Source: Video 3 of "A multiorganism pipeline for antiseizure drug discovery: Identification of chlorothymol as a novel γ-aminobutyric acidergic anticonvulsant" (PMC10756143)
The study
The authors test compounds in zebrafish, the nematode Caenorhabditis elegans, mouse and human brain slices, and mouse seizure models. In worms they use liquid-based assays of movement to study the small molecule chlorothymol and to compare strains carrying mutations in GABA-related genes.

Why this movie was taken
It illustrates the behavioural assay used for the genetic screen. Worms are incubated for 15 minutes in 300 µmol/L chlorothymol, a high concentration, without the convulsant pentylenetetrazol, and then watched over a 30-second interval. One worm is seen in a single transmitted-light view; there is no fluorescent marker and no labels. The strain is not stated for this file; it is probably wild-type N2, but this is unsure. The file's caption is only its number, so the match to this assay rests on the citation in the text. No clock or scale bar is printed, and the frame interval is not given.

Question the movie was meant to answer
How does the worm move, and which parts of its body move, after incubation in this concentration of the compound?

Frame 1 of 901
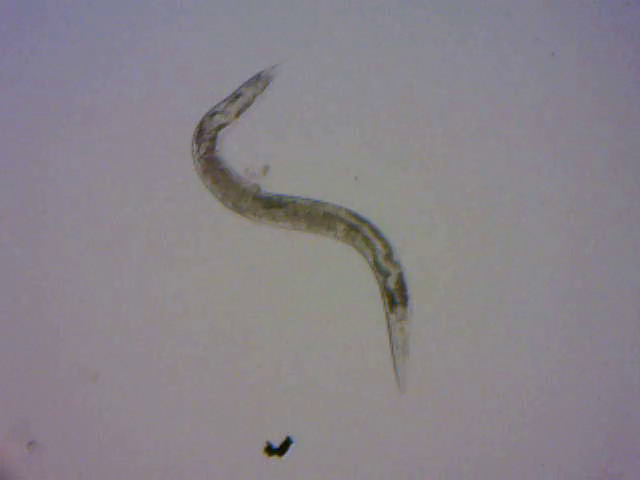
This nematode, probably an adult hermaphrodite, moves by passing dorsoventral bends along rows of body-wall muscle pressed against a flexible, pressurised cuticle. In other work on *C. elegans*, cholinergic motor neurons contract the muscle on one side while DD and VD neurons release GABA onto UNC-49 chloride channels to relax the opposite side. RME neurons use GABA to limit head bending. In liquid, a healthy worm normally thrashes its whole body in rapid alternating C-shaped bends.

Chlorothymol is reported to enhance GABA-A receptor currents, so too much inhibition could leave muscles slack. With no pentylenetetrazol present, the assay asks what 300 µmol/L does by itself, though a general toxic effect could also quiet the animal.

Here the worm rests in a shallow S, with a tighter bend toward one end and an opposite, gentler bend toward the other, so muscle length differs between sides along its body. It is neither straight nor visibly shrunken, and the granular mid-body, intestine and probably gonad with eggs, looks intact. Both ends taper, so I cannot yet assign the head with confidence. One still cannot separate a paralysed posture from a paused or ongoing swimming stroke; later frames must show which segments still bend.

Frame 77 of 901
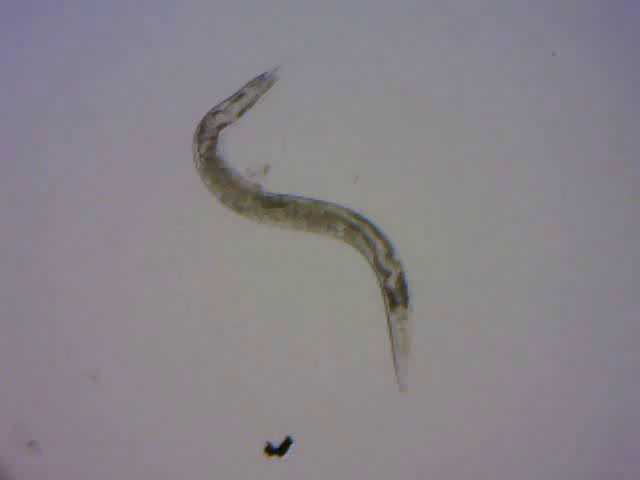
The trunk holds its posture: no swimming bend forms or travels, and both curves of the S stay in place. If the 901 frames span the 30-second observation, this stretch lasts about 2.5 seconds, in which a healthy swimmer would complete several strokes; a freely swimming worm in another movie of the same paper takes roughly 0.6 s per full cycle on the same timing. That argues against the ongoing stroke I left open in the first note, although a brief pause remains possible.

One part is not quite still. From about frame 50 the end beyond the tighter bend starts to curl inward, by about 2 degrees, while the mid-body does not turn. The muscles there may be changing tension slightly.

The motor circuit is therefore not producing the alternation needed for thrashing. Excess GABA-like inhibition could do this, but so could general toxicity or a direct effect on muscle. The body does not shorten visibly, so there is no sign of whole-body contraction.

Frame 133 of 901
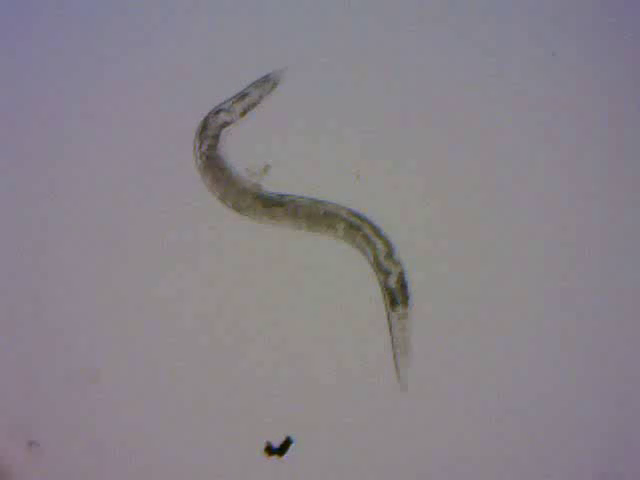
The trunk circuit still launches no swimming wave, but the muscles at the tighter bend are slowly deepening it: the beyond-bend end curls inward by another 2-3 degrees, about 5 degrees in all, and carries the apex with it. The mid-body and the other end do not turn, so this is local bending rather than rotation of the whole animal. It ends my reading of a wholly still worm.

The moving end is more probably the tail. Dark gut runs almost to it and stops short of a thin clear spike, whereas the opposite end has a long clear segment beyond a sharp gut edge, as expected of the pharynx region; two companion worms show the same arrangement. Residual activity would then lie in posterior body-wall muscle, not in the head with its own RMD and SMD motor neurons.

Passive recoil of the cuticle would tend to open a bend, so deepening suggests weak inner-side contraction or falling outer-side tone. At about 1.4 degrees per second it is far too slow for a stroke.

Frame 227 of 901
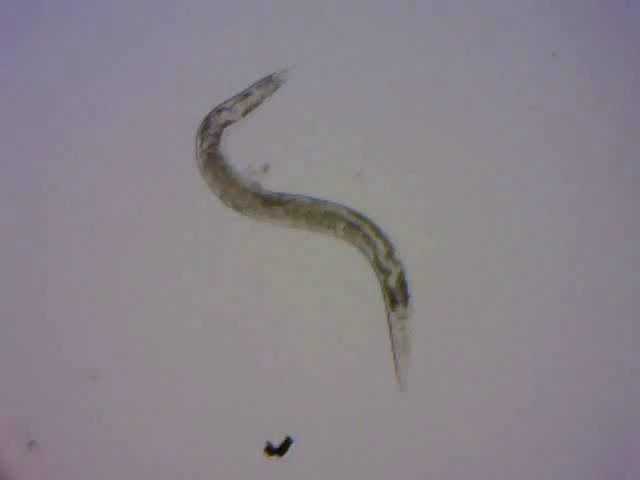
The motor circuit still launches no swimming wave, and the trunk keeps its S through what would be about 7.5 s if the file spans 30 s. A healthy swimmer would have made roughly ten or more strokes by now, so a momentary pause is less convincing.

The posterior-looking end goes on curling toward the inside of the tighter bend, by about 2 degrees more, so the whole curl is now about 7 degrees over some 6 s. It slows markedly, as if the muscle tension and the stiffness of the cuticle were coming into balance. The mid-body does not turn and the opposite tip holds. Because straightening is what elastic recoil would normally produce, a deepening bend modestly favours weak muscle activity on the inner side, or loss of tone on the outer side, over settling of the body.

Stillness of the trunk alone cannot separate GABA-like inhibition from general toxicity or muscle failure.

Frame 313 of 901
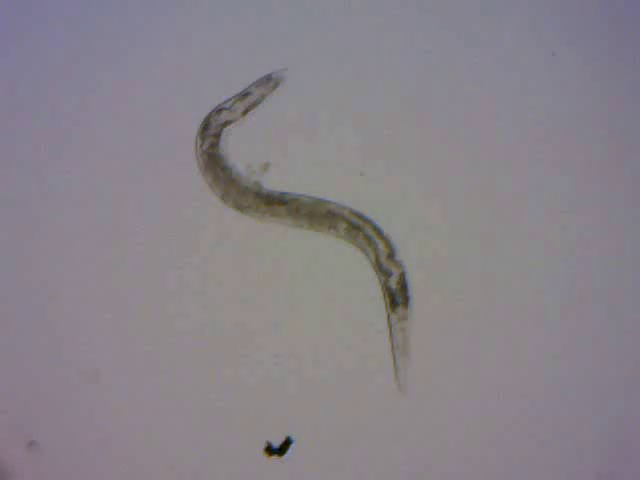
The posterior-looking end changes direction: its inward curl stops at about frame 241, which would be 8 s, and the bend then begins to open, by about 1.5 degrees by the end of the interval. The trunk keeps both curves of its S and produces no swimming wave through what would be about 10 s.

This reversal is smooth and small but real. At the same moment the trunk begins to glide along its own length toward the opposite end, by about 0.3% of body length, without shortening. The two changes starting together suggest one cause, probably a change in the tension around the tighter bend that moves the whole animal slightly. Weak muscle activity followed by release explains a curl and its reversal more easily than passive settling, though it is nothing like a stroke.

The gut and probable gonad hold their outlines, with no visible squeezing. Sustained loss of thrashing is clear; inhibition, toxicity and direct muscle failure remain open as its cause.

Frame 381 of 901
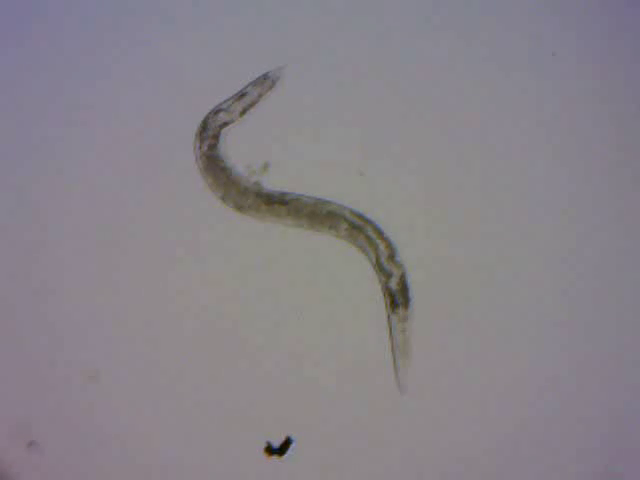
The trunk muscles still produce no swimming stroke: both curves of the S persist through what would be about 12.5 s if the file spans 30 s, by which time a healthy swimmer would have made many full-body bends.

The tighter bend keeps opening. The end beyond it swings outward by about 2 degrees, at roughly 1 degree per second, and the apex moves with it, so the bending takes place mainly between the apex and the mid-body rather than near the tip. The trunk again glides toward the opposite end by a fraction of a percent of body length, while its gut pattern stays intact.

This confirms the reversal seen last time. Feeble muscle tone that first rose and is now released could do this, and so could weak contraction on the outer side. With no rhythm or travelling bend, it is not evidence of a working swimming circuit, nor does it separate GABA-like inhibition from toxicity.

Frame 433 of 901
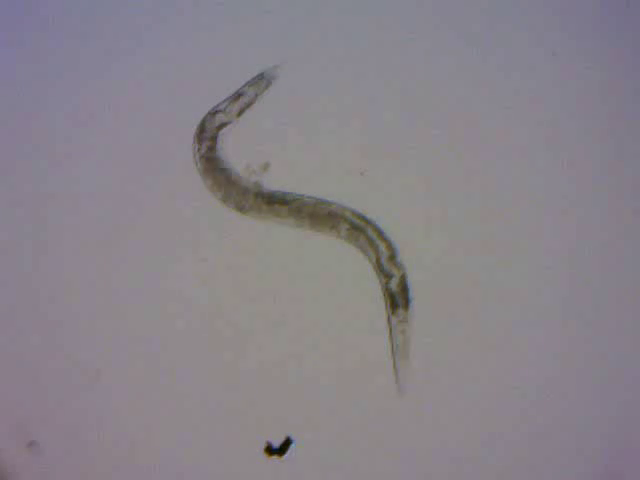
The locomotor circuit remains silent in the trunk: both curves of the S persist to what would be about 14.4 s if the file spans 30 s, almost half the observation, and no bend forms or travels.

The end beyond the tighter bend opens by another 2 degrees or so, now at about 1.3 degrees per second, slightly faster than before. Drift of the whole animal cannot explain it, because the mid-body turns by less than a degree; the opposite tip shifts only with the slow glide of the trunk. One-way opening over several seconds fits gradual loss of inner-side tone with elastic recoil of the cuticle better than rhythmic neural drive. Recoil alone, from a bend whose muscles had already let go, should slow down instead. So tone is probably still fading, or outer-side muscle is contracting weakly. GABA-like inhibition and general toxicity remain equally possible.

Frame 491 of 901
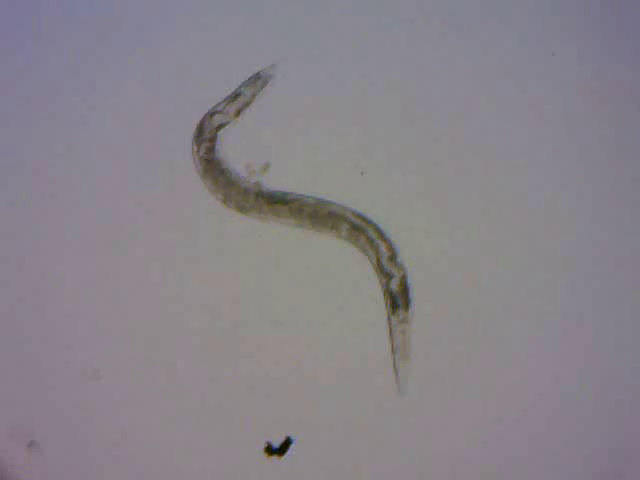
The worm's motor circuit still gives no swimming output. Both curves of the S persist to about 16.3 s if the file spans 30 s, and no bend starts in either half of the body or passes along the trunk. The gut and probable gonad keep their outlines, so there is no sign of body-wall muscles shortening the animal.

The tighter bend continues to open at about the same pace, by some 2 degrees, and its end has now passed slightly beyond the angle it had at the start. The earlier inward curl has therefore been fully undone. The opening has not settled at a resting shape. A sustained one-way change suits slowly failing tone on the inner side with the cuticle straightening the segment, or weak steady contraction on the outer side; it still shows no rhythm. Loss of swimming is well supported, but its cause is not.

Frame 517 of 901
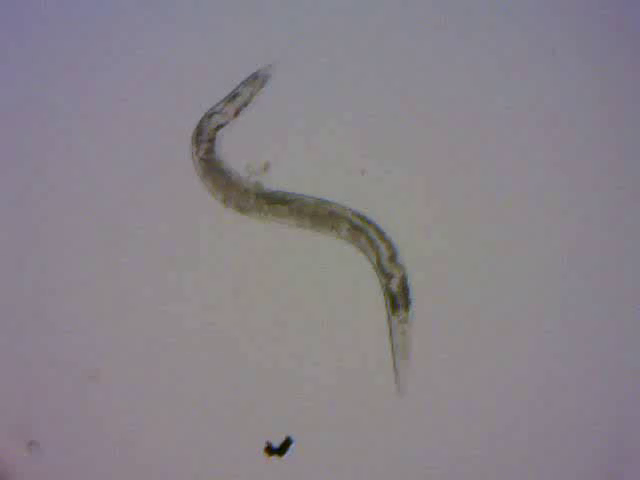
The worm's motor circuit still drives no swimming stroke. Over this short interval, just under a second if the file spans 30 s, a healthy swimmer would probably complete one or two strokes, yet no bend starts in the trunk. The tighter bend goes on opening by about 1 degree, at the pace of the last intervals, while the trunk hardly turns. So the slow change in tone around that bend is continuing and has not paused.

The dark gut keeps its outline, with no squeeze near either end. That says little about GABA: in other work, AVL and DVB neurons use it to excite the enteric muscles through EXP-1 receptors during defecation, but that cycle takes about 45 s (PMC9120479), longer than this whole observation. Absence of thrashing now extends to about 17 s, its cause still unresolved.

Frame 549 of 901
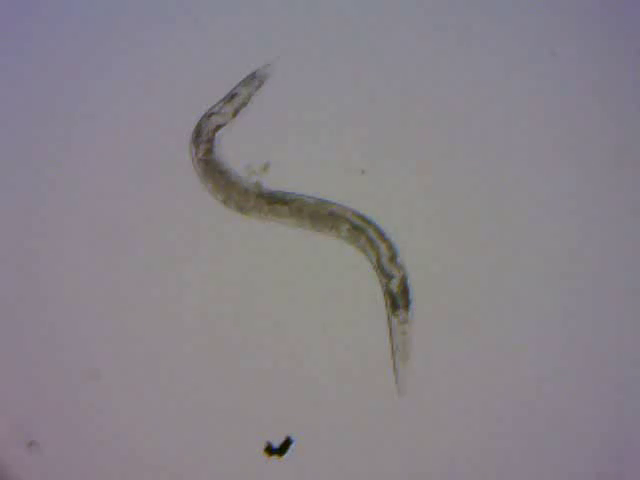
The worm's motor circuit still launches no swimming wave. Over about 1.1 s, to roughly 18.3 s if the file spans 30 s, the gentler curve keeps its shape and the folds of gut and probable gonad within it keep their places against the body wall, so no body-wall muscle is visibly shortening there. The tighter bend opens by about another degree, at much the same slow pace, and its end is now some 3 degrees outside its starting angle.

That end finishes in a thin, thread-like point, faint against the background. Such a point, reached after gut that runs almost to the end, suits a hermaphrodite's whip-like tail, and the long clear segment at the other end suits the head. If this is right, the head shows no bending of its own while posterior muscle slowly changes tension. The cause of the lost swimming, GABA-like inhibition or toxicity, stays open.

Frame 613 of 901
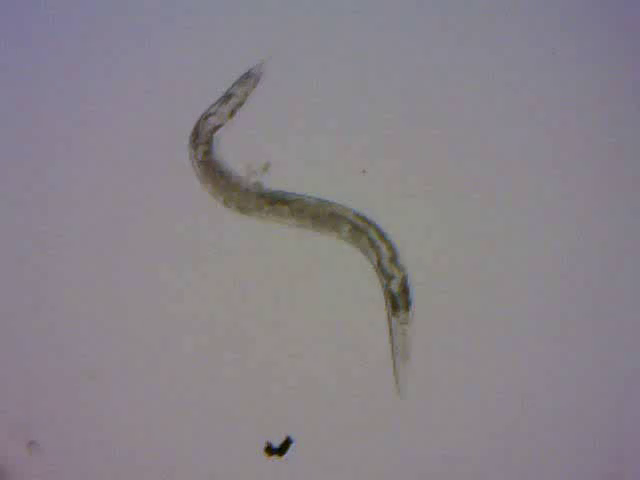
The muscles around the tighter bend are still changing their tension, while the trunk circuit generates no swimming wave, to about 20.4 s if the file spans 30 s. The end beyond this bend swings about 3 degrees further outward, evenly through the interval and at about 1.5 degrees per second, a little faster than before. The apex turns with it. The mid-body and the opposite end turn by only a fraction of a degree, so this is local opening rather than rotation of the whole animal.

Elastic recoil of a segment whose muscles had simply gone slack should slow as the bend straightens. An opening that keeps its pace or quickens therefore suggests that the balance of forces is still shifting: inner-side tone continues to fade, or outer-side muscle contracts weakly and steadily. I see no pauses that would point to bursts of activity.

Either way paralysis is nearly, but not wholly, complete; this does not separate GABA-like inhibition from toxicity.

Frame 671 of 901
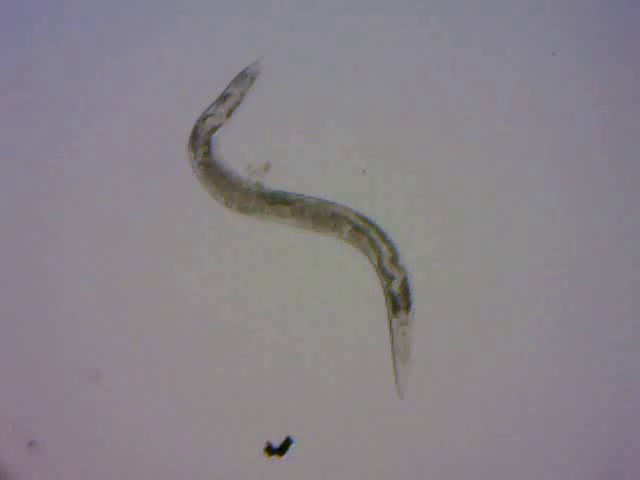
The muscles beside the tighter bend are still losing or shifting tension, while the trunk circuit sends no swimming wave, to about 22.3 s if the file spans 30 s. The end beyond that bend opens by another 3 degrees, evenly and at much the same speed as last time, about 1.5 degrees per second. The apex follows. The gentler curve holds its shape, while the trunk as a whole keeps gliding very slowly toward the opposite, head-like end.

A slow, smooth, one-way opening suits fading tone on the inner side, with the pressurised, elastic cuticle gradually straightening the segment. Weak, sustained contraction on the outer side would look the same. Neither amounts to rhythmic motor drive, and neither separates GABA-like inhibition from toxicity. The bending stays confined to one part of the body, probably the posterior.

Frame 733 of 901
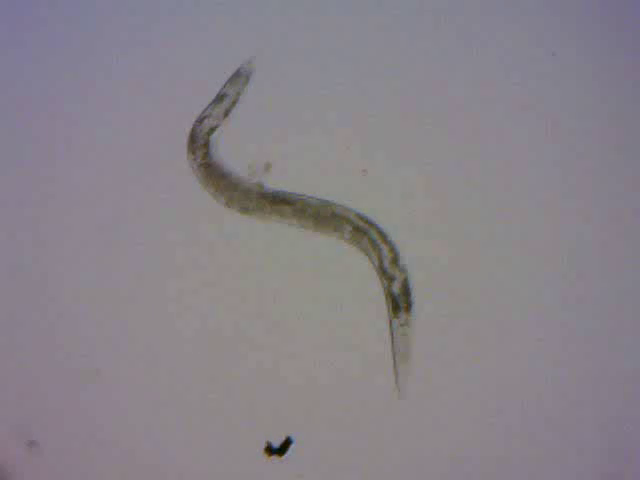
The body-wall muscles around the tighter bend are still changing tension, while the trunk circuit launches no swimming wave, to about 24.4 s if the file spans 30 s. The end beyond this bend swings roughly 3 degrees further outward, without a hold, at about 1.6 degrees per second. The mid-body and opposite end turn by only a fraction of a degree, so one part of the body is straightening rather than the whole animal rotating.

The opening has now run one way for about 16 s, and it has, if anything, quickened since it began. Recoil against constant, slack muscle would slow instead, so muscle on the inner side is probably still giving up tone, or muscle on the outer side is contracting weakly. A healthy swimmer reverses a bend in a fraction of a second, so this is not a stroke. It suggests a little residual or fading muscle tone in a nearly paralysed worm, and leaves GABA-like inhibition and toxicity unresolved.

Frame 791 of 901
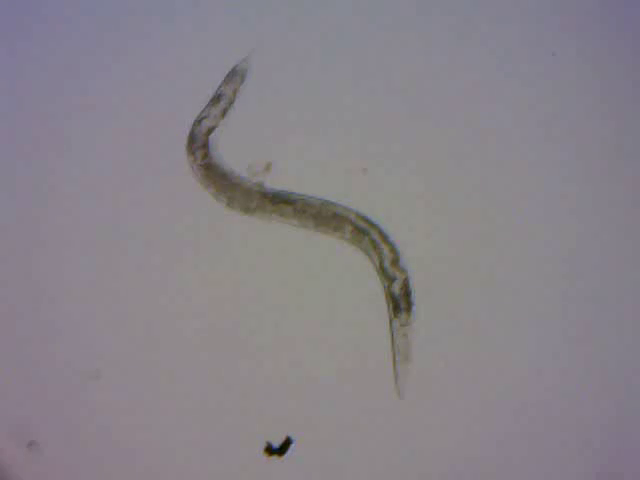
The muscles around the tighter bend still carry a slowly changing tension, while the trunk circuit sends no swimming wave, to about 26.3 s if the file spans 30 s. The end beyond this bend opens by another 3 degrees, spread evenly over the interval, while the gentler curve holds its shape.

The movement is smooth, without the catch-and-slip that friction against the surface beneath would be expected to give. Fading inner-side tone and weak, steady outer-side contraction both still fit. Slow flow of the liquid is a poorer explanation: a loose speck near the worm drifts steadily one way, whereas this end first curled in and later opened, bending relative to the trunk.

The moving end again shows a very fine point beyond the gut, supporting a tail. If so, the residual movement does not come from the head motor circuit. The near-paralysis still does not separate GABA-like inhibition from toxicity.

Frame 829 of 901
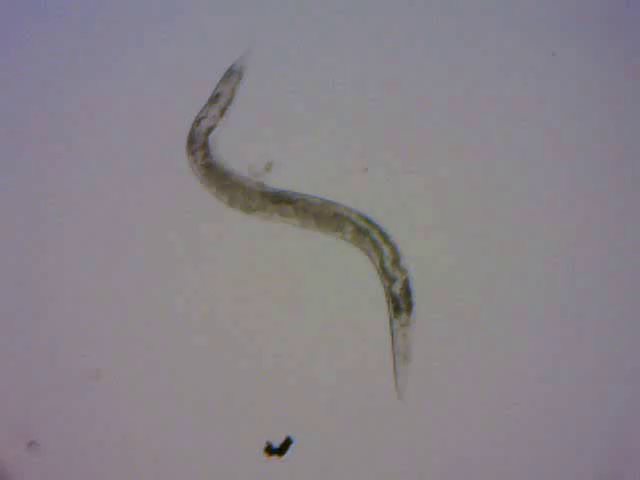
The body-wall muscles around the tighter bend go on losing or shifting tension, while the trunk circuit still sends no swimming wave, to about 27.6 s if the file spans 30 s. The end beyond this bend opens about 2 degrees further in this short interval, at an unchanged pace of about 1.6 degrees per second. The opposite end and gentler curve turn by well under a degree, so the tighter bend is still straightening by itself.

The even pace fits slow loss of inner-side tone with cuticle recoil better than intermittent contraction, though weak, sustained outer-side contraction would look the same. The dark gut pattern in the moving segment also shifts, perhaps from slight rolling or focus. The worm remains almost paralysed, and posture alone cannot separate GABA-like inhibition from toxicity.

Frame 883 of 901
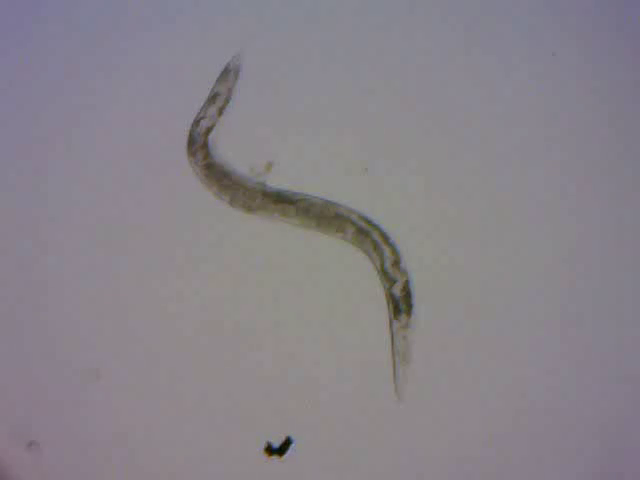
The body-wall muscles beside the tighter bend keep losing or shifting tension, while the trunk circuit still sends no swimming wave, to about 29.4 s if the file spans 30 s. The end beyond that bend opens about 3 degrees further without reversal, so it has opened about 18 degrees over the last 11 s, where a healthy swimmer would have made many full reversals. The rest of the trunk has turned a few degrees the opposite way over the movie, as expected when a body suspended in liquid bends itself.

So nearly the whole observation shows a worm without thrashing and with one slowly straightening bend. Fading inner-side tone with cuticle recoil fits, and so does weak outer-side contraction; the lack of slowing argues against simple recoil of already slack muscle. Whether GABA-like inhibition or toxicity causes the lost swimming would need other evidence. Recovery after washout would argue against killing. Resistance in *unc-49* mutants would implicate that receptor, but not show whether it is enhanced or blocked.

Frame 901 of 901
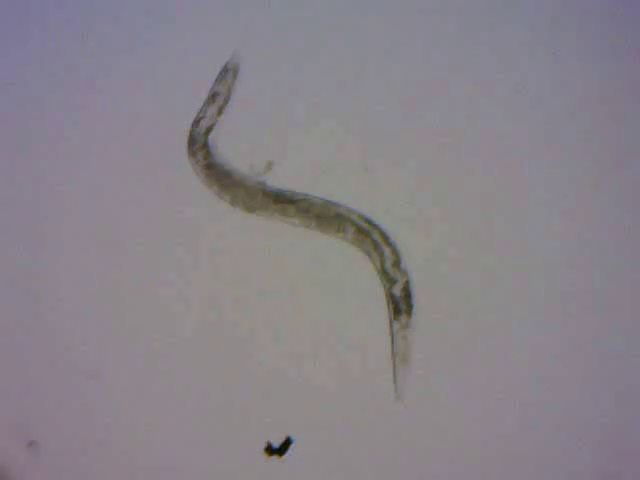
The worm's trunk circuit ends the observation as it began, without launching a swimming wave: over the last 0.6 s or so, to about 30 s if the file spans that time, both curves of the S hold. The end beyond the tighter bend opens by just under another degree, at the pace of the last intervals, so the slow change in tone has not run its course when filming stops.

For the question the assay asks, this worm shows no thrashing and no bend that travels. One end, probably the tail, curls in and then opens once, over seconds rather than fractions of a second. Excess inhibition of body-wall muscle, as expected if chlorothymol enhances GABA receptors, is plausible, but not the only candidate. In *C. elegans* the parent compound thymol also causes paralysis, and it reduces currents through both the levamisole-sensitive acetylcholine receptor and UNC-49 (PMC6901230); chlorothymol was not tested there. Toxicity and direct muscle failure also fit. One unstimulated worm, without an untreated comparison here, cannot show whether it could still respond to touch or recover.

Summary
*C. elegans* normally swims by alternating excitation of body-wall muscle on one side with GABA-aided relaxation on the other, producing rapid, travelling bends. Here that circuit produces no swimming stroke. If the 901 frames span 30 s, the trunk keeps its shallow S throughout, while a healthy worm would have thrashed many times; a freely swimming worm in another movie of the paper takes about 0.6 s per cycle on the same timing.

One end, probably the tail, does move slowly. It curls inward by about 7° from frame 50 (1.7 s) to frame 241 (8 s), reverses, regains its starting angle by about frame 465 (15.5 s), and opens on to about 22° beyond it by frame 901. From most curled to most open it swings about 29°. The opening is smooth and speeds up from about 0.7 to 1.6-1.8° per second, with no sign of settling. Initial curling followed by such opening suggests weak, slow changes in muscle tone. Simple elastic recoil of slack muscle would not deepen the bend first and should slow as it straightens.

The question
The movie answers this partly. It clearly shows that this worm, in 300 µmol/L chlorothymol as the background describes, does not thrash: the trunk holds the same S in frames 1, 241, 517, 733 and 901. The part that moves convincingly is the end beyond the tighter bend, turning together with the apex of that bend. The rest of the trunk only glides by about 2% of body length and turns 4-6° the other way. The moving end is probably the tail, because dark gut runs almost to its thin spike, while the opposite end has a long clear segment like the pharynx region of two companion worms. The cause is not answered. Enhanced GABA inhibition fits, but thymol in worms reduces currents through both the levamisole-sensitive acetylcholine receptor and UNC-49 (PMC6901230), so a mixed block at the neuromuscular junction is possible for chlorothymol too; general toxicity and direct muscle failure also fit. The movie shows one worm, without a labelled untreated control, touch test, recovery or stated strain.

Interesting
First, one end slowly curls and then opens while the trunk produces no stroke. Posterior motor neurons or muscles may partly escape the block, or lose tone unevenly. I am confident of the movement and its reversal at about 8 s, but not that it is active. Calcium imaging in body-wall muscle, with killed worms as a passive control, would test this.

Second, the trunk glides slowly toward the head-like end, starting when the tail-like end reverses. Mid-body, gut edge and clear end move by similar amounts, about 2% of body length, so this is sliding rather than lengthening of this stretch of the body. It is probably the mechanical reaction to the opening bend. The absence of clear lengthening or shortening there would match the paralysis without length change reported for thymol (PMC6901230), but one worm without a before-exposure view is weak evidence. Midline length before and after exposure in many worms would test this.

Third, a small bump lies on the body inside the tighter bend, and the loose material beside it follows the bump as the worm shifts, while a free speck drifts independently; the material is therefore probably attached. The bump sits about 38% of the way from the moving tip, not at mid-body where the vulva is expected, so a vulva with expelled contents is unlikely, though not excluded. Higher magnification before and after exposure, followed by washout and survival scoring, would help separate toxicity from reversible paralysis.

